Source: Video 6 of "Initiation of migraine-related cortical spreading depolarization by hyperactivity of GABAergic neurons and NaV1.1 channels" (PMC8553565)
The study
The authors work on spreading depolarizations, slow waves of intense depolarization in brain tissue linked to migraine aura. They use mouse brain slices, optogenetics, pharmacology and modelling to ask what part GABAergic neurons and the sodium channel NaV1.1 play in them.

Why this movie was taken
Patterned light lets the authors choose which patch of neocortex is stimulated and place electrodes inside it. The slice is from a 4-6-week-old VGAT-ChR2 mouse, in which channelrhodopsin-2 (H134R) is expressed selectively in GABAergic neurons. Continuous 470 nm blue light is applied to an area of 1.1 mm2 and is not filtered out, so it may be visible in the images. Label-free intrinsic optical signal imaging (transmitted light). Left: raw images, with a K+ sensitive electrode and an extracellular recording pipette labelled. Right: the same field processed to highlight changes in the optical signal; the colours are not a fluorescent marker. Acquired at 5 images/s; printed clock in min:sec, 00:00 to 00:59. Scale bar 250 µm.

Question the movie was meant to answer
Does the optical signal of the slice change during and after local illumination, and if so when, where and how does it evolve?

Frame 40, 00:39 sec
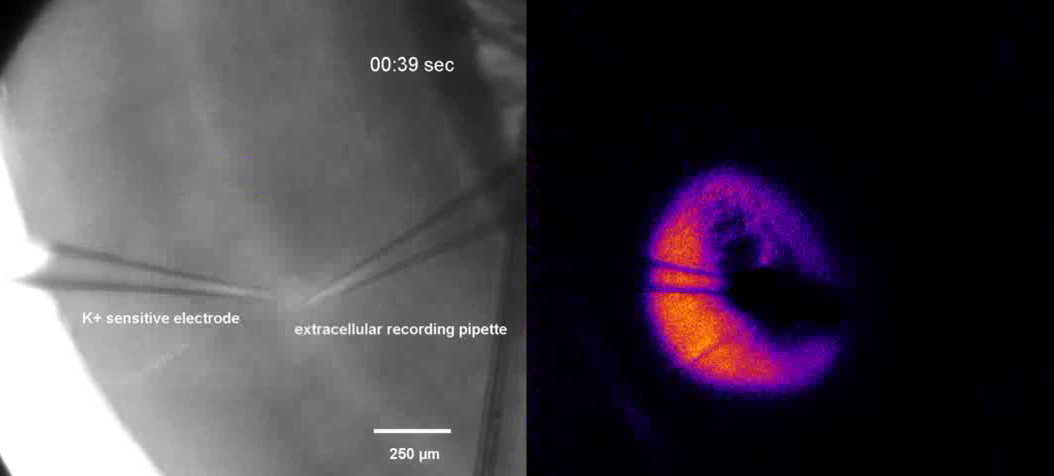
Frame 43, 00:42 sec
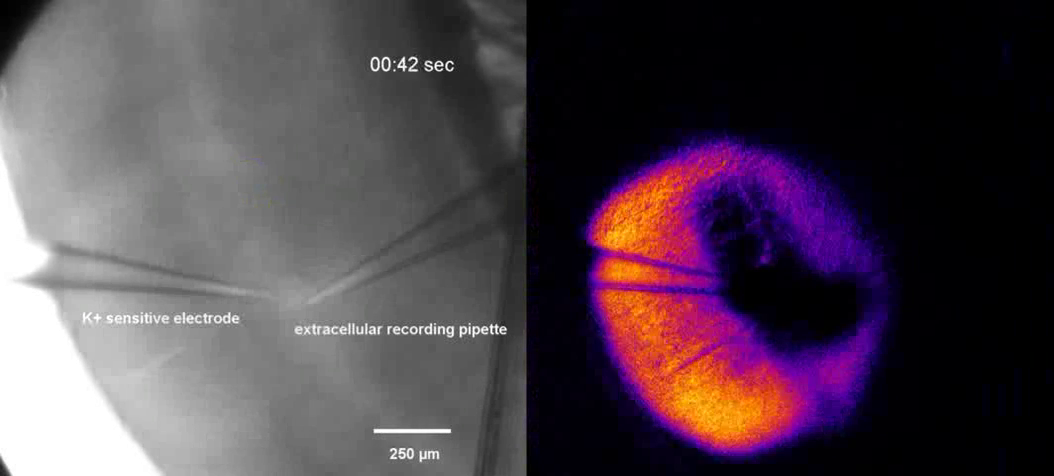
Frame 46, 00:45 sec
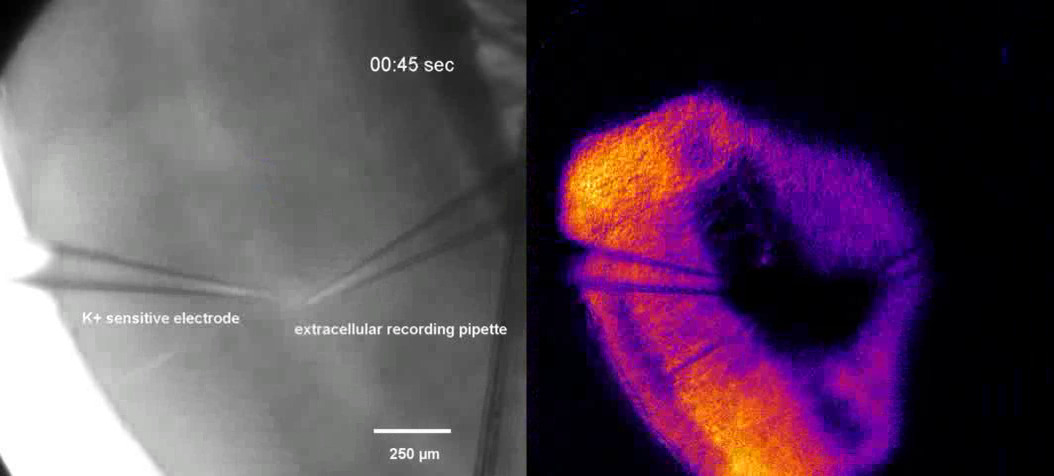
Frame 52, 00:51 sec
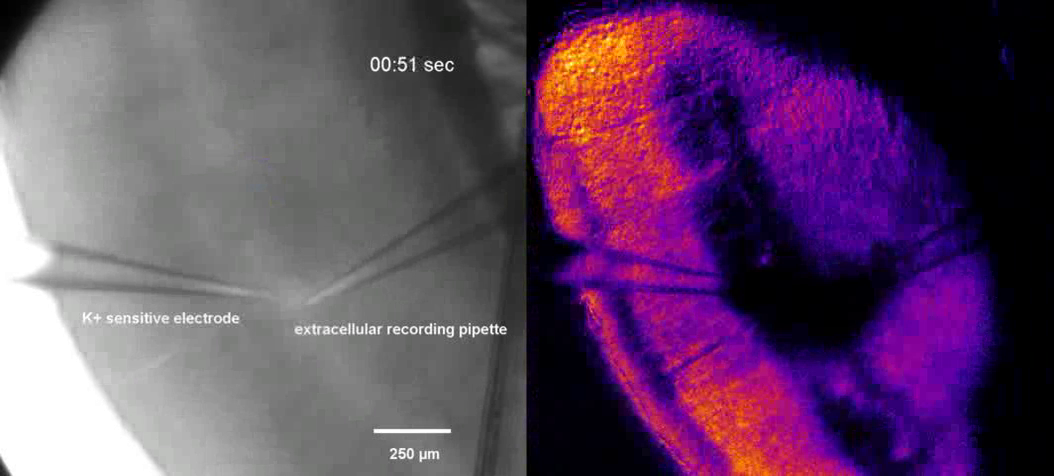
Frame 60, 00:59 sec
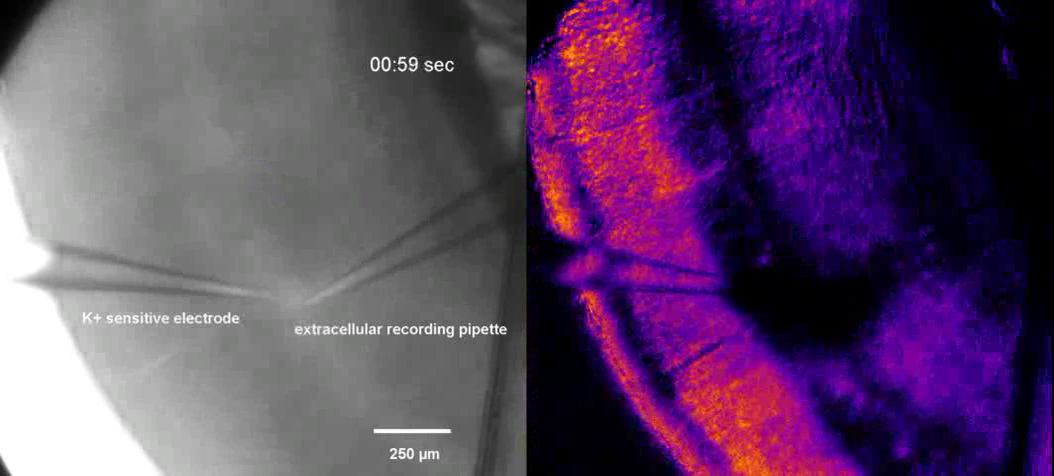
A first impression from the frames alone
A fixed dark core in the driven tissue that seems to skip the swelling phase. Seen: when the light goes off at 00:39, the tissue around the tips is already dark with a sharp edge. The notes measure it as slightly below its pre-light level, and the K+ tip darkened under light without visibly brightening first. The core barely grows for 20 s, while mid-depth tissue further along the sheet brightens first and then darkens. By eye the core also lies within the deep half of the lit patch, with its deep limit close to the patch margin. Known: swelling usually raises transmittance, and beading or organelle swelling can lower it later. Inference: cells under 35 s of interneuron drive and local K+ load may enter the high-scattering state almost directly, so stimulation history, not only the wave, would shape the response. Glass, local heating or a laminar property are strong rivals, and the notes mention a similar dark zone at a pipette in a KCl-triggered wave.

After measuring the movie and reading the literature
Dark core between electrodes: no skipped swelling shown
The small dark patch between the electrodes is real, but in the one sister movie of this kind with the blue light filtered out (one slice) 90% of the matching patch first brightened faintly, so these movies do not show that driven tissue skips swelling; the cause of the patch is untested because no movie has a lit area without glass.

What could not be tested comes first. No movie has a lit patch without electrodes, a light-only slice without channelrhodopsin, or labelled dendrites. The cause of the dark core is therefore open; what can be judged is whether it shows skipped swelling.

In spreading depolarization, swelling first makes tissue more transparent; later scattering, usually ascribed to dendritic beading, darkens it. In this one slice a dark core is really there. At light-off, 1,257 pixels at the tips average 2.0% below their pre-light level, without drift. Darkening starts under the light, by 1.4% at frame 37 and 3.5% at frame 38, with no resolved rise first. The core lies near mid-patch, not in its deep half, and grows 2.5-fold, mostly within ten seconds. Its later stillness is partly codec freezing.

Three results weigh against skipping caused by drive. First, 89% of the lit patch brightens by over 2%, although evenness of the drive was not measured. Second, Video 9 repeats the experiment with blue light filtered out (one slice, two pipettes). The same core appears, and its mean first rises to 2.1% and stays raised for about ten frames before falling to -4%. Ninety percent of its pixels rise first, against none in a null test. A rise this small could be missed in the main movie, where lit-frame noise is about 1%. Third, in Video 2, a KCl wave without illumination, tissue at the one recording pipette ends darker (-11%) than the rest of its layer (-2 to -8%).

Results on the other side: the main core shows no rise; a tenth of the Video 9 core, between the tips, fails the rise test; the Video 2 point lies on or beside the shaft, so its muted peak (11%) may be optical, and a nearby spot rose normally to 22.5%; and the Video 9 gradient along the layer is not monotonic.

The ordinary account is favoured, not proven: a biphasic response, earliest where the wave starts, in a layer that darkens anyway, modified by glass. Seen: the core, the brief rise in Video 9, the laminar band, a darker pipette site in never-lit tissue. Inferred: beading and the weight of each factor. Slow K+ build-up, measured by the authors inside but not outside the initiation area, might still mute or hasten the response.

Fig. 8 and Supp. Fig. S6 do not plot the core; other figures were not opened. The nearest paper, on anoxic depolarization, already reports rise-then-fall and layer dependence. What remains new is a description, mainly a caution about optical signals near tips.

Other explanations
1. Stimulation history. Strong form, true skipping: about 8%. Weak form, drive mutes the rise or hastens darkening at the ignition site: about 20%. For: K+ rises slowly inside but not outside the initiation area (Fig. 8, Supp. Fig. S6); no rise resolved in the main core; 10% of the Video 9 core does not rise. Against: 90% of the Video 9 core rises; 89% of the lit patch brightens, though evenness of light power and ChR2 drive was not measured. Untested without an electrode-free patch.
2. Glass alone (shadow, track injury, leak): about 30% as sole cause. For: core elongated along the tips; Video 2 shaft; Video 7 core along the shaft. Against: tissue away from glass in Videos 2 and 9 also darkens.
3. Lamina alone: about 10%. For: a dimmer band continues along the layer in the main movie and Video 9. Against: the core is deeper and more muted than most of the lamina.
4. Local heating or photobleaching: about 5%. Against: faint patch-wide fading under light, while core darkening starts with the ring at f37. No light-only control available.
5. Display or codec artefact as origin: under 5%. Present in raw panels before and after light-off; clipping and frozen blocks exaggerate sharpness and fixity.
These overlap (a tip effect can act with any other) and do not sum to 100%.

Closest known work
Nearest: PMC5736969 (opened), rat barrel-cortex slices under oxygen-glucose deprivation. Transmittance rises then falls, attributed to swelling then beading; waves start and spread preferentially in layer 4; the rise is smaller below L2/3. Same: order and laminar dependence. Differs: anoxic, no optogenetics, no tip-centred core.
PMC3137632 (opened): swelling raises transmittance, beading lowers it in swollen tissue. Same mechanism; differs: terminal depolarization, human slices.
PMC3430631 (opened): reflectance during hypoxic SD in hippocampus, wavelength dependent; relevant to the mixed blue and transmitted signal.
PMC10408042 (opened): IOS at and away from the KCl puffer tip in mouse cortex; no dark core in the passages read.
PMC12136302 (opened): same group, IOS for speed; no dark core in the passages read.
Left as new: only the description of a dark core with a muted rise around pipette tips at an optogenetic ignition site, of unknown cause. Papers were read by keyword, not in full.

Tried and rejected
Video 7 light-off frames: core about +1% at f378-388, then -4.7% by f422; codec blocks and baseline drift make the rise unreliable. Video 5: the hole near the tip ranges from -0.4 to +2.2%, with no clear darkening. Video 8: obscured by dye. Main-movie ring hull: centre (233,298) at f37 is near the core, but (215,284) and (219,283) at f38-39 are not, so wave origin at the core is only roughly supported there; Video 9 peak-time map supports it better. Small ROIs near label text were replaced by masks in the main movie. No further test could be run: the call allowance is spent.

